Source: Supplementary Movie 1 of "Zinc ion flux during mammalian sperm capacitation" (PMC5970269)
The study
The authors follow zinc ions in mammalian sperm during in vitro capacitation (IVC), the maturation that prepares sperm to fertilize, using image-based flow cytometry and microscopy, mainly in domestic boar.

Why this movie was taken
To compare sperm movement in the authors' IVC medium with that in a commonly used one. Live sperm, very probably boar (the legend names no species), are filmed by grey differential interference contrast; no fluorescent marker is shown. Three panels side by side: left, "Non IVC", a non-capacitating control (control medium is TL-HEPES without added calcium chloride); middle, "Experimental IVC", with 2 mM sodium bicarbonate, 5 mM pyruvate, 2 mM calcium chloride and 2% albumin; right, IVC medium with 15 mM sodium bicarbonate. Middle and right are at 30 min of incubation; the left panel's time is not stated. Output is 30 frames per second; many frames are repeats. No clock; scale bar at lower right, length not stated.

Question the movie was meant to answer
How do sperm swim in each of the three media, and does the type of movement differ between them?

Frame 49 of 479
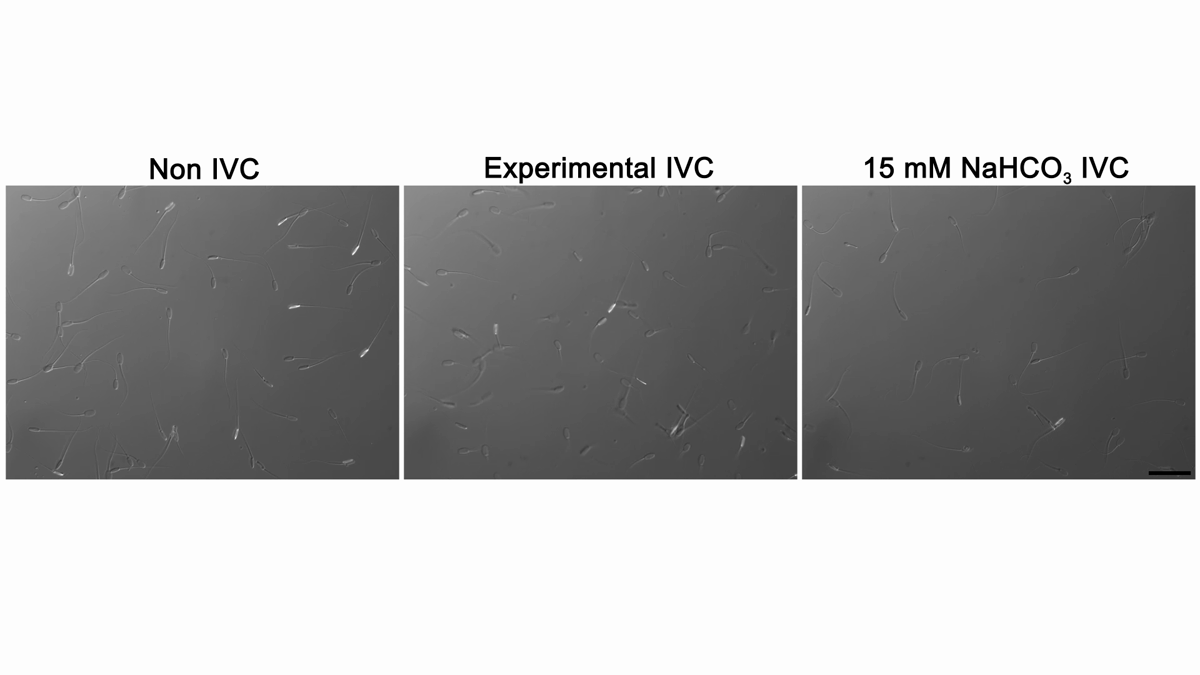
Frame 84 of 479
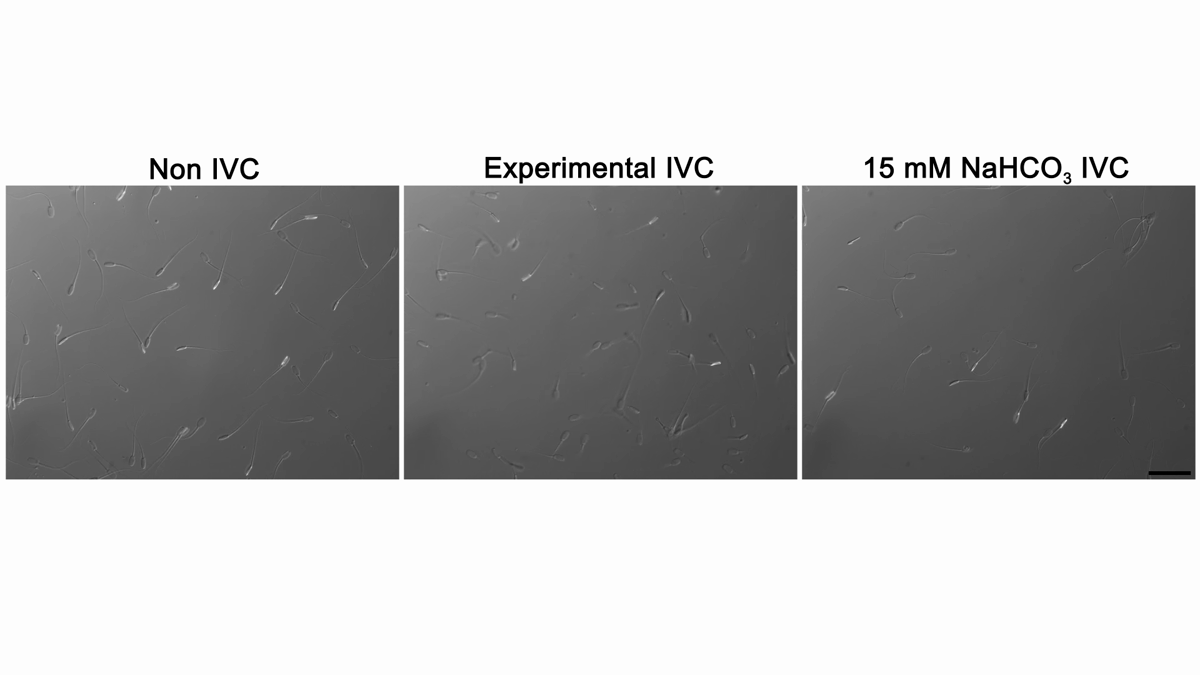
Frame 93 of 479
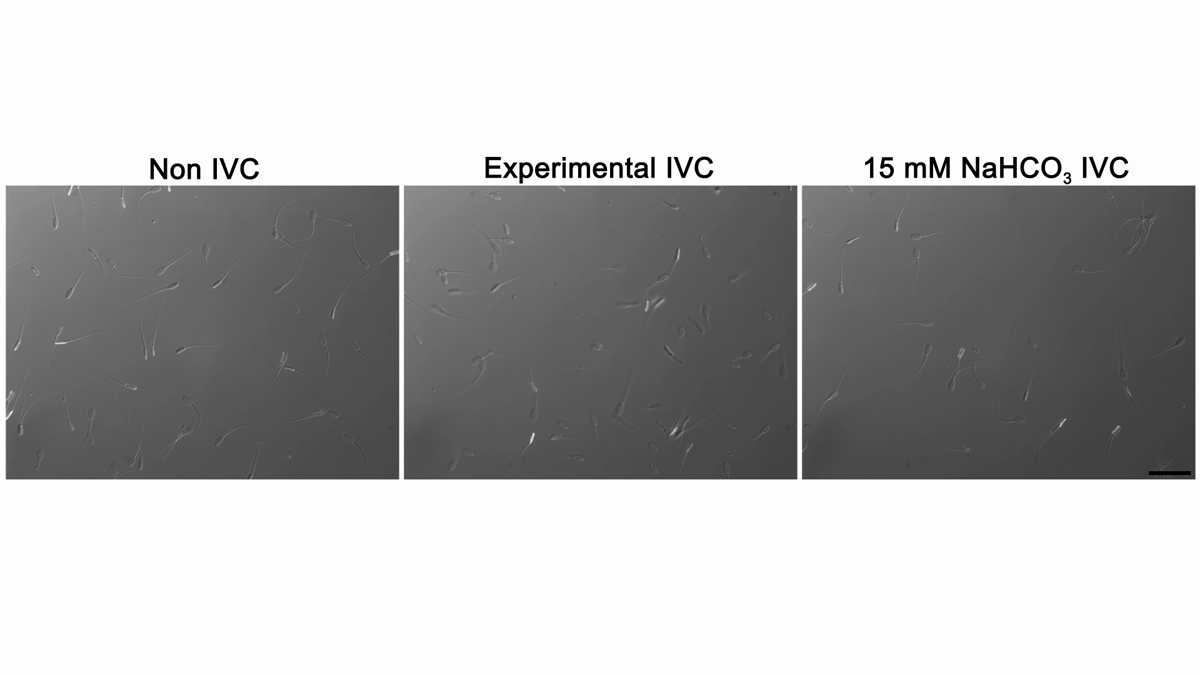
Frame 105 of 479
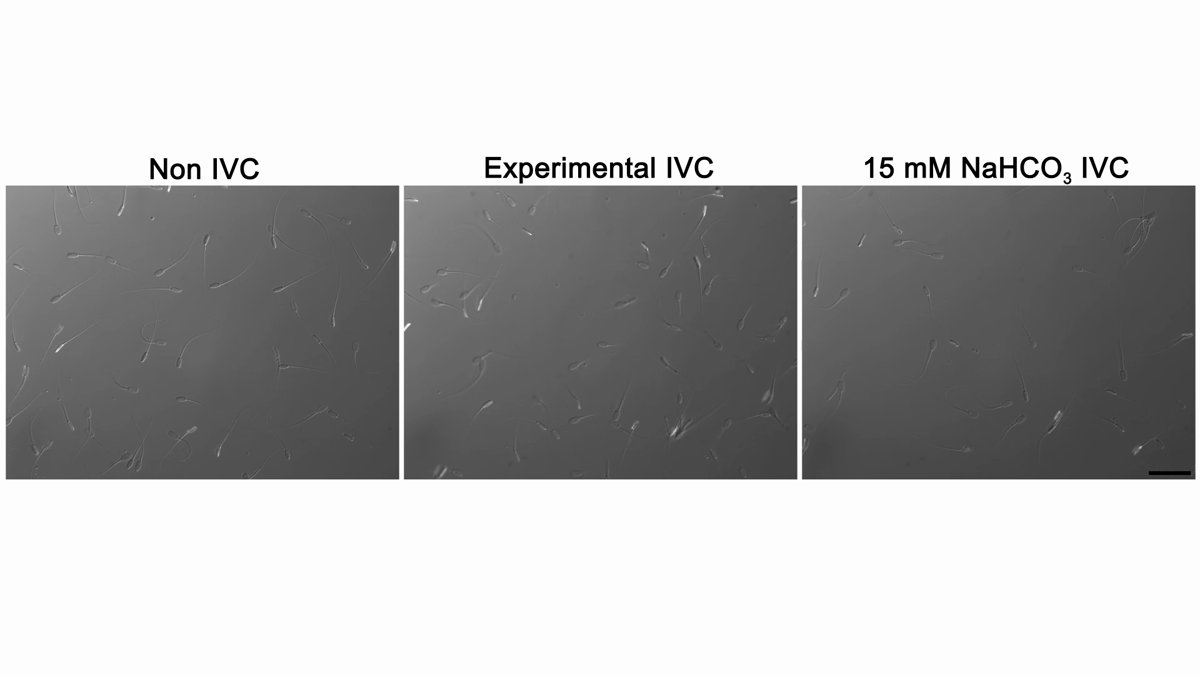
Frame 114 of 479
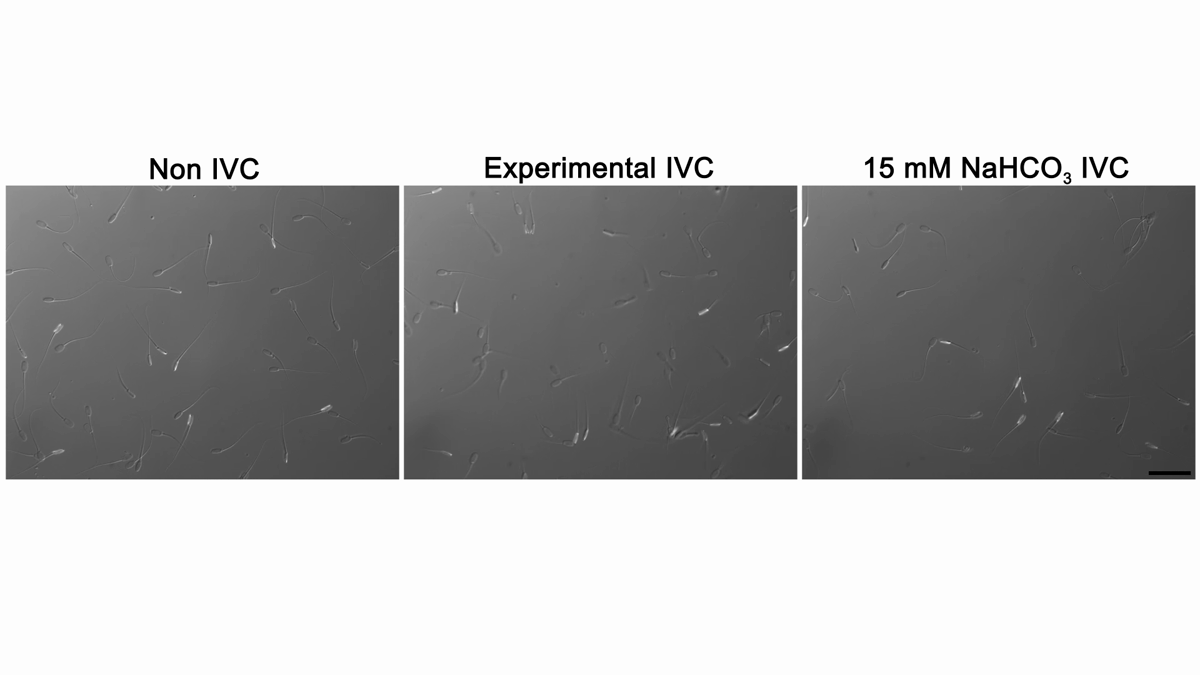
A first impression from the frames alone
A tethered sperm turns repeatedly in one sense but pauses while its tail keeps beating. The cell makes full turns in one sense, at its steadiest taking 2-3 s per turn. It stops turning around frames 269-299 and 373-392 although its tail still flexes, and then resumes in the same sense. One-way rotation of head-tethered human sperm with an uneven beat is known (PMC5680276). The start-stop pattern is the less expected part. Inference: beat asymmetry may switch on and off within one cell, perhaps with calcium or cAMP, or the tail may be blocked or the head grip may change.

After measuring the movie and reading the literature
One head-stuck sperm spins, stalls, then resumes
One sperm stuck by its head turns clockwise like a clock hand, twice stalls for just over a second of playback while its tail still moves, then goes on the same way; a turning rate that varies down to zero is already published for stuck human sperm.

One sperm in the 15 mM bicarbonate panel is stuck by its head to the left of a small clump, and its free tail drives it round like a clock hand. With repeated frames removed, it makes about 5.4 net clockwise turns, the faster ones taking 1.7-2.4 s of playback. It stalls twice, at frames 257-301 and 384-419. Its tail keeps changing shape, and turning resumes in the same sense. The first reader was right, but dated the second stall about ten frames early.

The limits come first. This is two stalls in one cell. A second head-held sperm in the panel also spins clockwise, about 3.4 turns, but its slowing is not separable from wobble (p 0.29 and 0.45). Two further held cells do not spin at all. In the first cell the stalls are far beyond steady turning, yet a harsher shuffle of its steps gives p 0.09-0.21. A rate that wanders to zero is shown; an on-off switch is not.

Does contact explain it? A passing tail lies alongside in the first stall, but only from about frame 272, after the stall began; it may have prolonged it. In the second, no contact is seen until the tail reaches the clump at about 422. Does the grip move? The head sits within 0.3 pixel of its position at the same angles on other turns. Friction without displacement remains possible, and the head tips edge-on soon after the second stall.

Does the beat become symmetric? The proximal bend disappears in the second stall but is unchanged in the first. Across the movie, turning and bend correlate at 0.38, not significantly (p 0.065). With about 13 images per playback second, beat harmonics cannot be measured. The first reader's calcium or cAMP idea is untested.

The other three movies have no comparable cell. The source paper uses this movie only to show similar hyperactivation; Fig. 2, Supplementary Fig. 5 and the supplement text do not treat spinning.

The behaviour is known in kind. Tethered human sperm turn at rates varying smoothly between 0 and 0.5 Hz, set by the second harmonic rather than mean bend, which would permit a stall with the bend intact. Porcine head-stuck pivoting is an established score of beat asymmetry, and tethered spinning is described in mouse. What is left is one probable boar cell that stalls twice: real, but ordinary, and its cause is not shown.

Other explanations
(a) Changed head grip or friction, about 0.2. Against: head centroid in stalls equals that at the same angles on other turns (stall 1: 53.5, 56.7 versus 53.8, 56.8; stall 2: 57.0, 50.4 versus 57.3, 50.5; differences 0.3 px or less), so the grip point did not shift. For: curvature unchanged in stall 1; friction without displacement is not excluded; the head turns edge-on and dark at 422-440 after stall 2, so the hold is loose. (b) Contact with a passer or the group, about 0.15. For: a passing tail is alongside at 272-281 in stall 1 with the tail displaced, so it may have prolonged it; slow spells near 80-113 and 422-434 coincide with the tail reaching the group. Against: stall 1 begins at 257, some 15 frames earlier; in stall 2 no contact is seen until about 419-422; the group side is crossed unslowed at 231-239 and 325-331. Contact out of focus, or with drifting particles near the tail in stall 2, is not excluded. (c) Frame repetition or aliasing as the whole cause, about 0.03: new tail shapes appear throughout the stalls, but aliasing could hide a changed beat. (d) Pinning at one angle, about 0.02: stalls lie near -141 and +76 deg, both crossed on other turns.

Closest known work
PMC5680276 (opened), nearest: tethered human sperm revolve with velocity varying smoothly between 0 and 0.5 Hz, correlated with the second harmonic (R 0.91), weakly with mean curvature (0.13+/-0.65). Same: spinning whose rate reaches zero. Differs: human, high-speed; Fig. 1b itself not viewed. PMC9019019 (opened): porcine sperm stuck by the head pivot up to 360 deg, scored as beat asymmetry over 10 s. Same behaviour, probably same species; I saw no within-cell time course in the passages read. PMC4354980 (opened): mouse tethered sperm spin, some do not, one reverses after changing cheek; sense follows head orientation. Differs: reversal rather than same-sense stall. PMC4448887 (opened): adhered human sperm with minimal rotation before 4-aminopyridine. Left as new: only that 1 probable boar cell stalls twice and resumes in the same sense.

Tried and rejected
Two-state switching (shuffle p 0.09-0.21). The second cell as a replicate of stalling (fails the steady null); my earlier claim that stalling looks common is withdrawn. Mean curvature as sole cause (only stall 2 fits; overall p 0.065). Shift of the grip point (none). Angle pinning. Contact as the cause of both stalls. Frame repetition. First crop missed the cell.

